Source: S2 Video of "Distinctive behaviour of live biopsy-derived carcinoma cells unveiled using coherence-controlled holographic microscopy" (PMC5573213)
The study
The authors culture cells from biopsies of human head and neck squamous cell carcinoma and use coherence-controlled holographic microscopy (quantitative phase imaging) to follow shape, movement, mass and division of single live cells, without any stain.

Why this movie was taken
It shows FaDu, an established line from a human hypopharyngeal tumour, filmed as the comparison for the biopsy-derived SACR2 cells. No drug treatment is mentioned. Single panel. Pseudo-colour represents the phase signal converted to dry mass density (pg/µm²); no colour key is printed, but red probably marks the highest density and blue tones lower density. There is no fluorescent marker. The printed clock runs from 00:00 to 14:40 h, so probably about 4 min apart (calculated, not stated). The paper describes a 66 h FaDu recording at 1 min intervals; this is probably an excerpt, but that is not stated. Scale bar 50 µm.

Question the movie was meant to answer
How do FaDu cells behave over time in culture, in shape, grouping, movement, growth and division?

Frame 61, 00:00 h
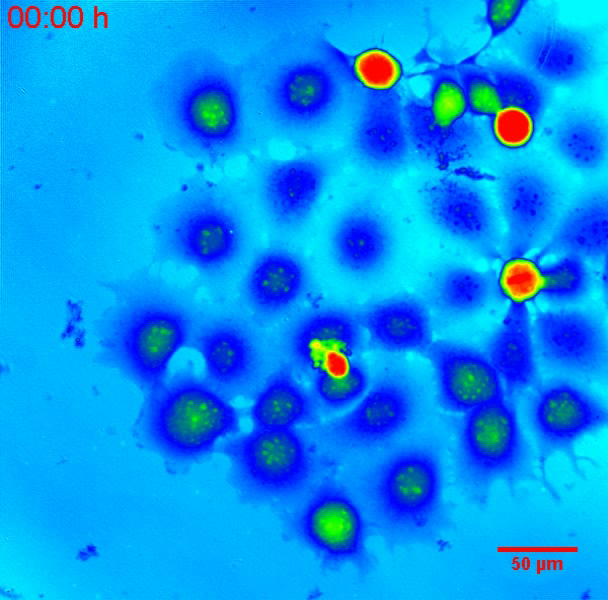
FaDu cells are epithelial carcinoma cells that still cling to their neighbours, and here they form a loose island of flat, spread cells whose margin faces bare substrate. The phase signal reports dry mass, mostly protein, per unit area. Each cell therefore peaks over its thick nuclear region, where the dense granules are probably nucleoli, and thins into a broad lamella. The same measure should let the film separate growth, a rise in total mass, from rounding, which piles the same mass onto a smaller footprint.

At the start, the population is already cycling. On the right of the island, well inside the free edge, one cell has rounded up and carries a dense bar across its middle, most likely a metaphase plate seen edge-on; strands radiate from it toward flat neighbours, consistent with retraction fibres and remaining contacts. Two other round, very dense cells near the top could be mitotic or loosely attached and dying; their signal is too saturated to show chromosomes. Mid-island, a compact, smooth-edged dense body sits against a ragged granular cluster. The granules look like the remains of a dead cell; the body could be part of the same corpse or a small cell that has not spread, and one frame cannot tell. Outer cells extend thin, jagged lamellae onto free substrate, and small gaps between cells show that the sheet is not sealed. Movement cannot be judged from one frame.

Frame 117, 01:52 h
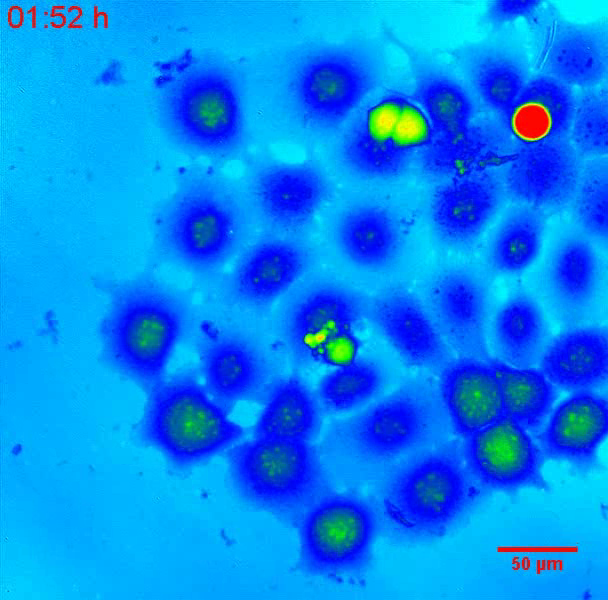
Two cells complete division in this interval, separating mitotic rounding from growth. The metaphase cell splits by 00:18 h across its dense bar, confirming a metaphase plate. Its daughters, each with a dense band that is probably its chromosome set, are joined only by a narrow neck at 00:38 h. By 00:56 h they have flattened, as substrate adhesion presumably rebuilds, and they end about 50 µm apart.

One of the uncertain round cells near the top was also mitotic: it stays round to 00:38 h and is two cells by 00:50 h. These daughters remain pressed together and only begin to thin after about 01:35 h, so respreading is much slower here. The other round cell has neither divided nor spread, leaving arrest, death or poor adhesion possible. Two compact cells between these round ones flatten meanwhile, and the strand tying one of them to the undivided cell is gone by about 01:26 h.

The mid-island dense body loses density as it draws clear of the ragged granules and becomes a smooth oval. A small cell starting to spread would do this, and so would a corpse leaking mass. Toward the lower right, three cells draw together and thicken without dividing, probably through contraction and closer contacts.

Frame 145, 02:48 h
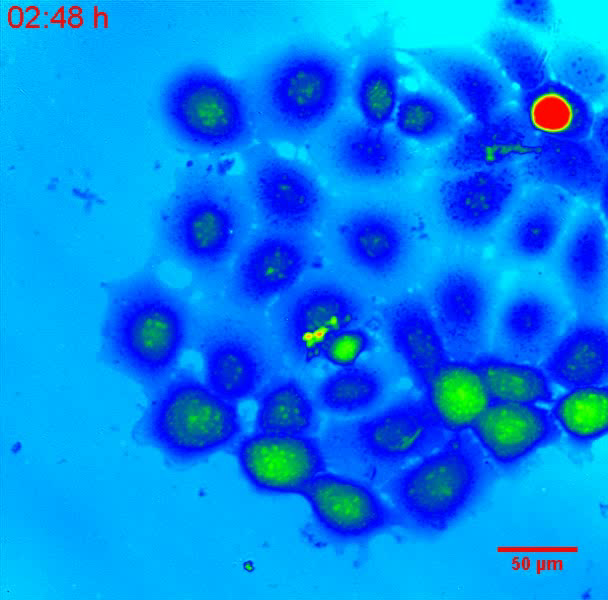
The second pair of daughters completes its delayed respreading: their density falls steadily from 02:02 h, and by 02:48 h they are flat, separated cells with nucleolus-like granules visible, consistent with interphase nuclei. Slow spreading was therefore a delay, not a failure.

Along the lower margin, cells contract instead. One cell of the three-cell cluster thickens, relaxes by 02:20 h, then nearly rounds at 02:38 h. Two neighbours farther along the edge thicken, and one elongates until a dense link joins them. Changes this quick and partly reversible point to actomyosin contraction pulling on cell contacts, not growth; early mitotic rounding remains possible in the roundest cell.

The upper right of the island shifts outward by roughly 10 to 15 µm while the left margin barely moves. The undivided round cell and nearby debris travel with it, so it is probably carried by the cells beneath. Debris also crosses a lower cell and halts over its nucleus, perhaps on rearward-flowing cortical actin, though fluid drift could contribute.

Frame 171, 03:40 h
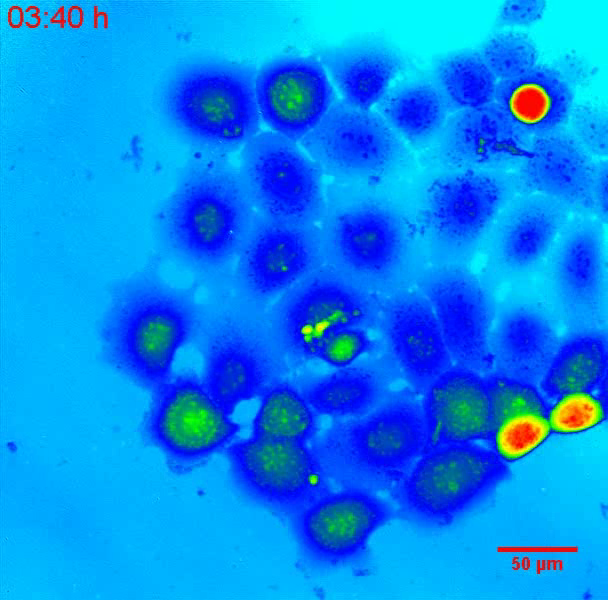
Contraction passes from one cell to its neighbours along the lower margin. The cell I thought might be entering mitosis relaxes between 02:48 and 03:06 h, regaining a flat, granular profile without dividing, so its rounding was reversible contraction. Meanwhile two touching edge cells pull in to small, smooth ovals, most sharply after 03:22 h, and their density climbs. Mass cannot double that fast by synthesis, so they are piling existing mass onto less area. Neither shows a metaphase bar yet. Mitotic rounding, contraction or loss of adhesion all remain possible. The large cell beside them stretches toward them.

Farther along, the dense link between two cells thins and gives way by about 03:06 h, and both flatten, consistent with tension being released.

A particle wandering off the island reaches the margin and moves inward, probably carried by a lamella. The linear debris leaves the nucleus for a neighbour's border, so it had only paused there. The dense round cell shifts back about 15 µm, still undivided.

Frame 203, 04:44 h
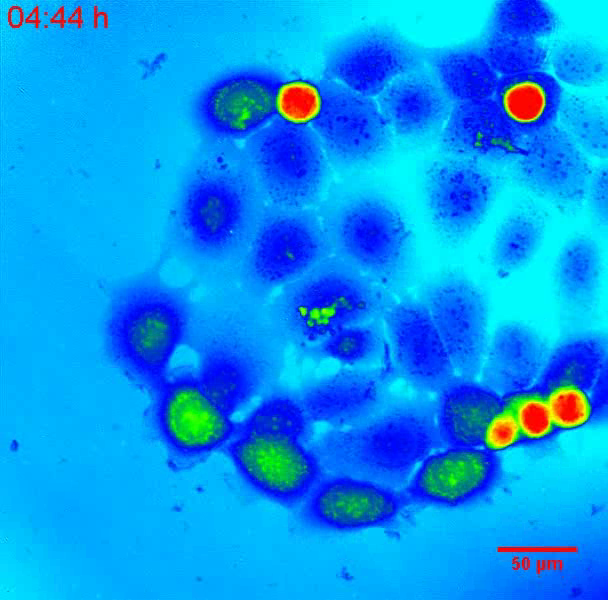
One of the two contracting edge cells was in mitosis: it becomes a tight sphere by 04:02 h, is two-lobed at 04:22 h and is two cells by 04:28 h, about an hour after its sharp rounding. The outer daughter is already thinning at 04:44 h, presumably rebuilding adhesion. The other edge cell stays rounded and undivided, so its state remains open.

A flat cell at the island's upper left also rounds between 03:50 and 04:12 h, probably entering mitosis, since its density climbs as its footprint shrinks. Its outer neighbour moves about 15 µm toward it, either pulled through their contact or spreading into the vacated space.

The mid-island dense body turns out to be a living cell rather than a corpse. By 04:10 h nucleolus-like granules show inside its smooth outline, and by 04:44 h it is a small flat cell with a thin border, having taken more than four hours to spread; a baseline drop exaggerates only the last step. The ragged granules beside it stay dense and sit over the neighbouring cell. A particle travels roughly 90 µm inward across several cells to these granules. Cortical flow could carry it over each cell, but crossing cell borders also fits drift over the island.

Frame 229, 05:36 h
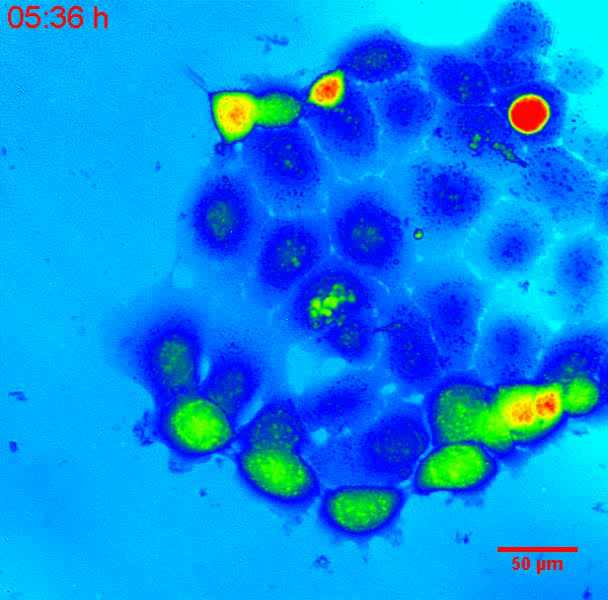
Both candidate mitoses finish, so three neighbouring or nearby edge cells have now divided within about an hour. The undivided lower-margin cell shows two separating bands, its anaphase chromosomes, at 04:52 h and is two cells by 05:02 h. The upper-left cell elongates at 05:02 h and has split by 05:10 h, about an hour after rounding fully.

Sisters respread unequally. The upper-left daughter nearer the margin thins by 05:28 h while its sister, tethered by a thin strand, stays dense. The outermost lower-margin daughter also flattens before its sister. Local substrate and contacts probably set the pace.

The upper-left outer neighbour draws in to a dense, angular shape, trailing what is probably a retraction fibre, so it may be contracting or entering mitosis. Beside the lower daughters, a flat cell thickens by 05:02 h, then partly relaxes. A left-margin cell moves about 20 µm toward its neighbours.

A granule leaves the dead-cell cluster and crosses several cells, again fitting drift. The round upper-right cell, undivided after 5.5 h, now looks more arrested or dying than normally mitotic.

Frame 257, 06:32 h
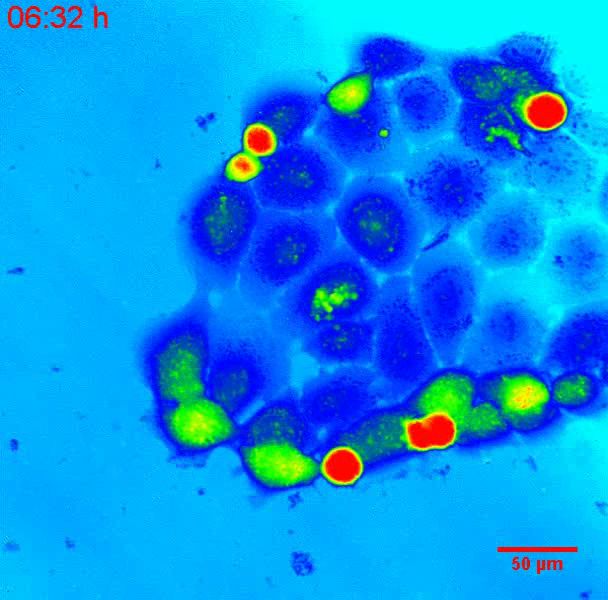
Mitosis continues along the island's edge. The upper-left cell that might only have been contracting is confirmed as mitotic: it rounds by 05:46 h and is two cells by 06:22 h. On the lower margin, one cell rounds by 05:54 h and is two-lobed by 06:32 h, consistent with cytokinesis. Its neighbour rounds by 06:04 h, leaving thin retraction fibres and drawing about 30 µm inward, but stays undivided. Division so far favours the margin, perhaps because edge cells are less crowded, but the first division at 00:18 h lay well inside the sheet and the sample is small.

As these cells round, the flat cell between them thickens and spreads along the free edge, probably helping keep the margin continuous. Earlier daughters keep respreading unequally: the right-hand lower sister thins and separates by 06:22 h while the cell beside it stays much denser. The upper-left tethered sister has thinned but remains compact.

A left-margin cell withdraws its broad lamella and thickens, probably by contraction. The arrested-looking round cell remains undivided, and a flat cell beside it thickens at 06:32 h.

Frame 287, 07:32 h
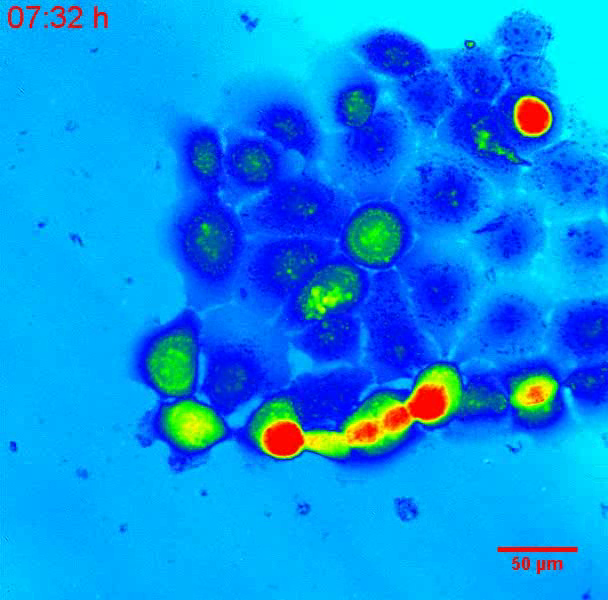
Both lower-margin mitoses finish by 06:42 h, so four daughters now line the free edge. Strung end to end, they move about 15 µm inward by 07:32 h. They may be linked by contacts and pulled by the contracting edge, though new daughters also grip the substrate weakly. The outermost daughter stretches into a thinner bridge and its two neighbours begin to lose density, but the innermost stays round. Next to the chain, a previously flattened cell condenses abruptly between 06:52 and 07:02 h and is round by 07:32 h, so either mitotic entry or contraction fits.

At the upper left, the newest sisters respread by 07:22 h and separate, the margin-side one first. The older tethered sister finally flattens too, more than two hours after dividing.

A mid-island cell steadily thickens and rounds, its border sharpening. If this is early mitosis, it weakens the edge preference I suggested. The arrested-looking cell remains undivided, while its thickened neighbour has flattened again, fitting reversible contraction.

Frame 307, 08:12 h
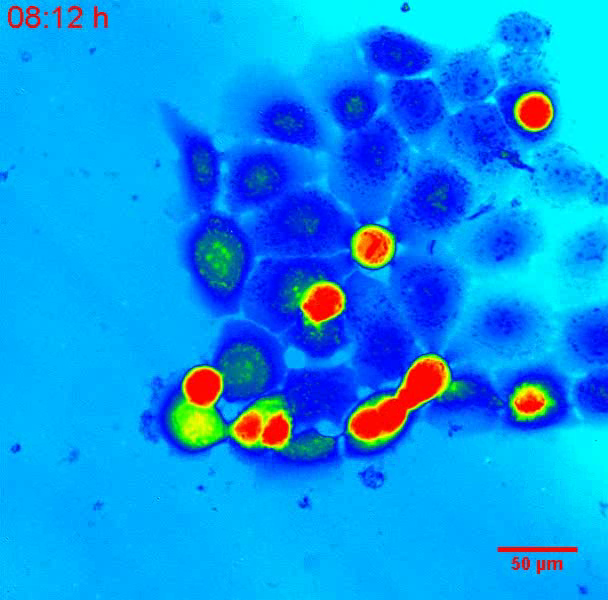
Mitosis now reaches interior cells again, as it did at the start, so the edge preference I suggested looks weaker. The mid-island cell rounds sharply by 07:46 h and shows a dense diagonal bar from about 07:56 h, most likely its metaphase plate. It is still undivided at 08:12 h, with thin strands to its neighbours across gaps opened by its shrinking footprint. The cell beside it, overlain by granules, condenses quickly between 07:46 and 07:58 h. The left-margin cell I read as contracting becomes a dense sphere by 07:52 h. Both probably entered mitosis, though neither shows a plate.

On the lower margin, the condensed cell was mitotic: it splits between 07:38 and 07:46 h, and its daughters stay pressed together. The stretched daughter beside them flattens, thinning its link to the chain to a thread. At the chain's inner end, the large cell pressed against the innermost daughter condenses to saturation by 07:40 h, so the two form one dense body; mitotic entry or contraction would fit. The two daughters between regain density instead of spreading, perhaps as tension along the chain eased.

An upper-left edge cell extends a long, tapered protrusion onto free substrate. The arrested-looking cell remains undivided.

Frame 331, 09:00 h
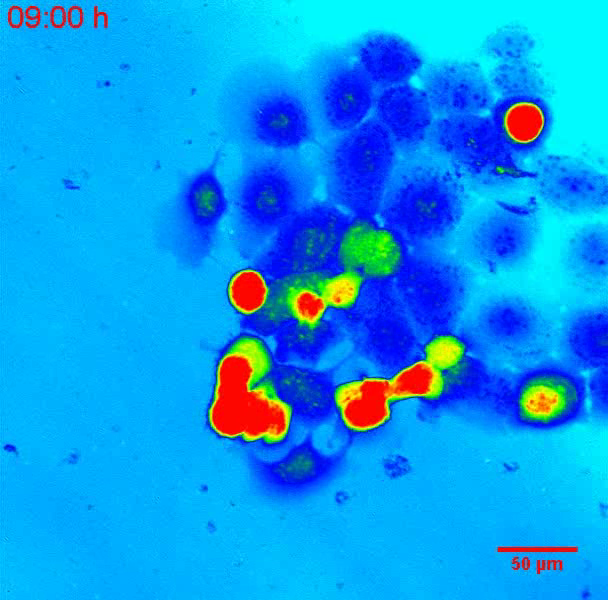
The three interior and left-margin cells I suspected of mitosis all divide. The left-margin sphere splits by 08:28 h and the granule-overlain cell by 08:44 h. The plate-bearing cell splits abnormally: two dense chromosome bands part by 08:24 h, one to each main lobe, while a small third lobe with no clear band pinches away by 08:32 h. Thin bridges then join it to both sisters, and by 09:00 h all three have flattened into one broad mass. The third lobe could be a large bleb or a small third daughter, and tightly apposed sisters or failed cytokinesis would look alike here.

At the inner end of the lower chain, the dense body made by a daughter and its large neighbour pinches off a round lobe between 08:30 and 08:36 h, which thins by 09:00 h. That is the pace of cytokinesis here, so the large neighbour probably divided, about 50 min after condensing, though saturation hides its chromosomes.

At the lower left, the cell below the new left-margin daughters condenses to saturation by 08:46 h, and the group draws roughly 20 µm inward into a dense clump, probably by contraction against weak mitotic adhesion, while the flat edge cell below spreads outward. Above them, a flat margin cell steadily thickens, then becomes a sphere by 08:54 h, fitting mitotic entry.

The upper-left edge cell withdraws its long protrusion and spreads a lamella the opposite way, reversing polarity.

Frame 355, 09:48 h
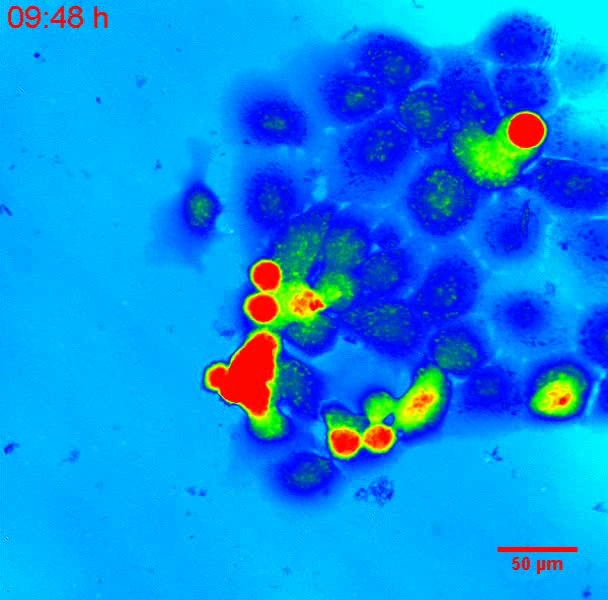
The plate-bearing interior cell did complete cytokinesis: its broad mass thins and shows a border by 09:24 h, and by 09:48 h two flat cells flank a widening cleft. That rules out failed cytokinesis. A smaller third body becomes visible at one end of the cleft by about 09:46 h, where the third lobe had merged, so a small third daughter now seems more likely than a bleb. The left-margin sphere was mitotic too, splitting between 09:32 and 09:40 h into two round daughters that have not yet begun to flatten.

Respreading resumes along the lower chain. The lobe at its inner end is flat by 09:24 h and its neighbour thins and elongates, while two dense round cells shift about 15 µm outward, undoing the earlier inward pull. Farther along the edge, a daughter from the earliest lower-margin divisions is still thick more than four hours later, so respreading can stall. The lower-left clump stays saturated and pushes out a round lobe from 09:30 h, either a bleb or a displaced daughter.

The neighbour of the arrested-looking cell thickens steadily from 09:16 h. It relaxed from a similar state before, so contraction is likely, with mitotic entry possible. Flat cells nearby gain density together, which may be a baseline shift rather than growth.

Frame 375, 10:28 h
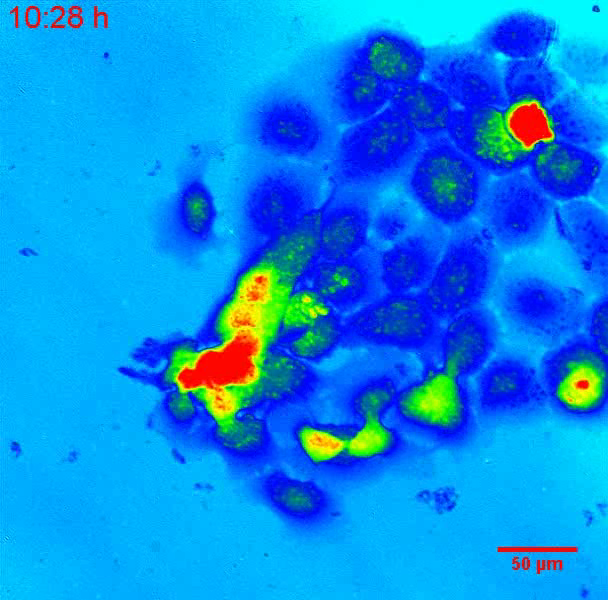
Respreading now dominates along the left and lower margins. The left-margin sisters stay nearly spherical until about 10:14 h, then flatten together by 10:28 h into an elongated band of cells, about 50 min after dividing. Beneath them, the saturated clump loosens: its round lobe merges back into the outline by 10:02 h, as a bleb would, though a daughter rejoining the mass would look the same. By 10:28 h, a thinner cell with a granular centre emerges below and lower cover reaches onto free substrate. Ragged material beyond it could be protrusions or debris.

In the interior, the small third body of the abnormal division separates from both sisters by 10:14 h and spreads as a distinct, unusually small flat cell. The granule-bearing cell's two daughters each carry bright granules, so the debris was shared out at division and probably lay inside or stuck to that cell.

In the lower chain, the two dense cells flatten quickly between 09:54 and 10:02 h, then draw into angular shapes joined by a narrow contact. Their inner neighbour becomes triangular, tethered to an interior cell, consistent with tension through retained contacts.

The arrested-looking cell's neighbour thins from 10:08 h, so it was contracting again, not entering mitosis. The arrested cell itself abruptly loses its smooth outline then, becoming lobed and angular without clearly dividing; late reattachment or death-related blebbing both fit.

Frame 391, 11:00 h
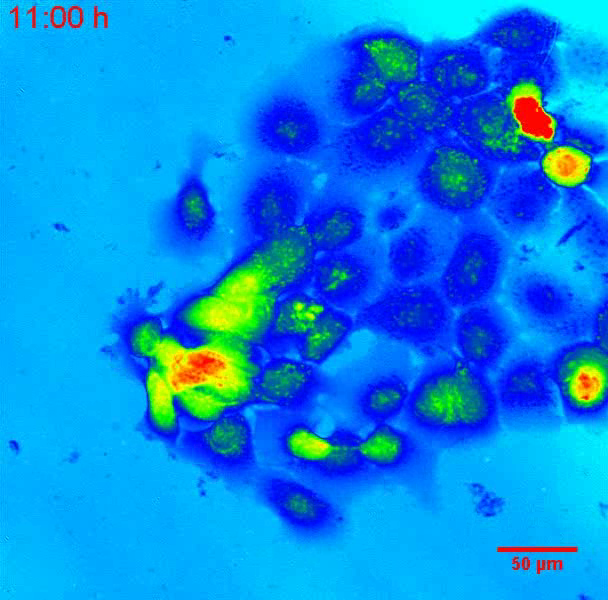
The dense cells along the left and lower margins keep respreading, and the lower-left clump begins to resolve into separate cells. Its saturated core shrinks from about 10:44 h as two smaller bodies, one rounded and one elongated, stand out on its outer side. These could be daughters re-adhering, which would fit an undetected division inside the saturated clump. Just above, the left-margin sisters thin further and one reaches outward.

In the lower chain, the triangular mass loses its tether by about 10:44 h and becomes a broad, granular dome, consistent with tension being released as it re-adheres; ridges across it leave open whether it is one cell or two. The two angular cells draw apart, stretching their contact into a thread.

At the upper right, a flat cell touching the arrested-looking one stays spread to 10:44 h, rounds by 10:54 h and is much denser at 11:00 h, probably entering mitosis, though no plate shows. The arrested-looking cell elongates into a bent, lobed shape with a thinner end; delayed division, reattachment and dying all remain possible.

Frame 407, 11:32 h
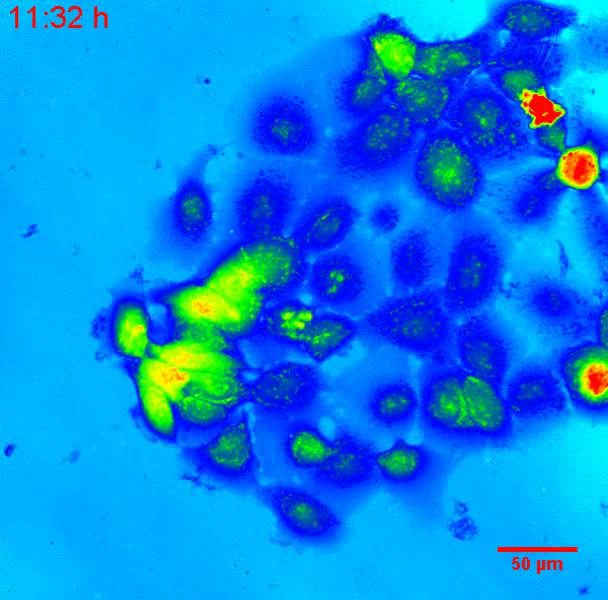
Respreading now separates daughters that had looked like single masses. In the lower chain, the granular dome develops a line across it from 11:06 h and by 11:32 h is two flat, apposed cells. It did not round up first, so this is probably not a new division but two cells of the chain that had lain pressed together. The two angular cells lose density and their thread disappears by about 11:22 h, the outer one moving roughly 15 µm away. The lower-left clump also thins, and its outer lobe elongates as a distinct cell.

At the upper right, the rounded cell shows a dense central bar at 11:06 h, probably a metaphase plate, supporting mitotic entry. It remains undivided, with strands radiating to neighbours, probably retraction fibres. The arrested-looking cell's dense core shrinks and turns jagged while thinner bodies appear at both ends; late-spreading daughters or a dying cell over living ones both fit.

At the upper left, an edge cell condenses and its margin pulls in, fitting contraction or early mitosis.

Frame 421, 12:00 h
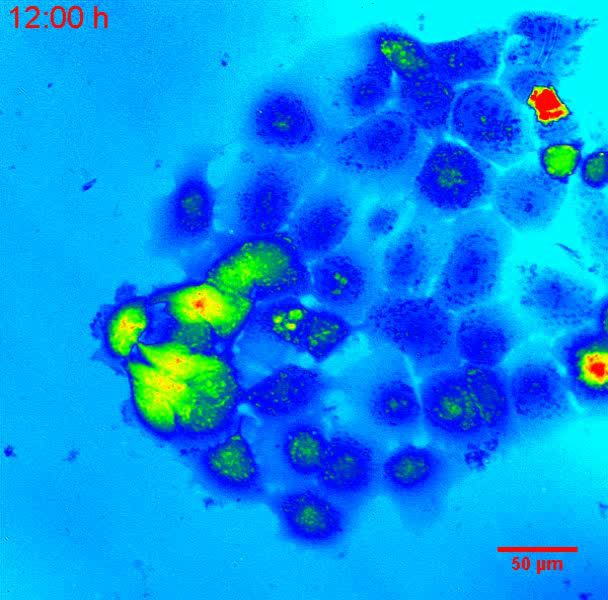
The upper-right cell completes mitosis, confirming that its dense bar was a metaphase plate. Two parallel bands, its separating anaphase chromosomes, appear at 11:36 h, and by 11:42 h a narrow neck joins two daughters. Division takes minutes, whereas the cell had stayed round for about 40 min beforehand. The daughters' bands then fade as they lose density, fitting early respreading and chromosome decondensation. A baseline drop on this side of the field exaggerates the loss, so the flat neighbours' simultaneous fading is not evidence of mass loss.

The upper-left edge cell relaxes into a stretched, granular profile, so it was contracting rather than entering mitosis. The arrested-looking cell keeps its dense, angular core while the bodies at its ends thin and flatten, favouring a dying cell over living ones.

The small dense cells along the lower margin keep flattening. In the lower-left clump, however, the elongated outer cell pulls back against its partners by 11:46 h, forming one fan-shaped mass, so its separation reversed, probably through retained contacts.

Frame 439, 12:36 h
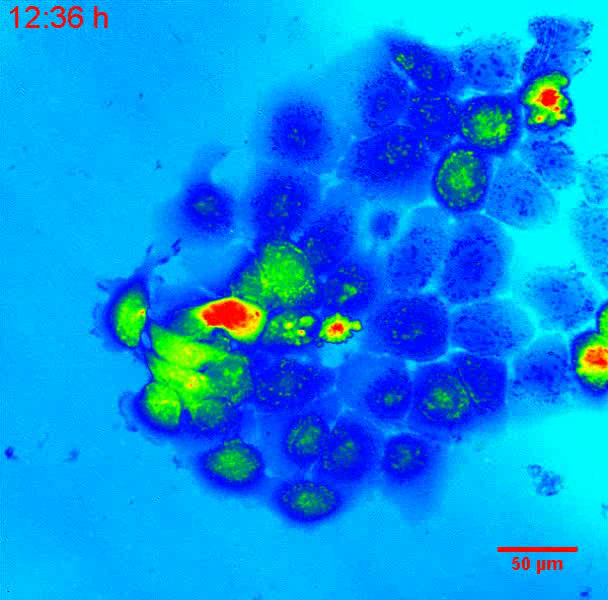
A cell inside the island now appears to die: the small cell beside the granules that had taken more than four hours to spread at the start of the film. It is still flat at 12:20 h, pulls in to a ragged, beaded outline by 12:22 h, and is a small dense body with protruding blebs by 12:36 h. That speed and blebbing fit apoptosis, driven by cortical contraction, far better than mitotic rounding, which has stayed smooth here; in other cancer cells seen by quantitative phase imaging, apoptosis-type death likewise shrinks, rounds and blebs the cell [PMC6994697]. The arrested-looking cell also breaks into lobes around a shrinking core from 12:12 h, strengthening the dying reading.

Next to the arrested-looking cell, two flat cells round in succession, at about 12:12 and 12:24 h. Neither shows a plate, so mitotic entry and contraction both fit. A left-margin cell condenses to saturation too, while the fan-shaped clump thins and separate bodies reappear.

The newest upper-right daughters flatten by about 12:12 h, some half an hour after dividing. A debris cluster leaves the lower margin and travels roughly 45 µm over bare substrate, where cortical flow cannot carry it, supporting fluid drift.

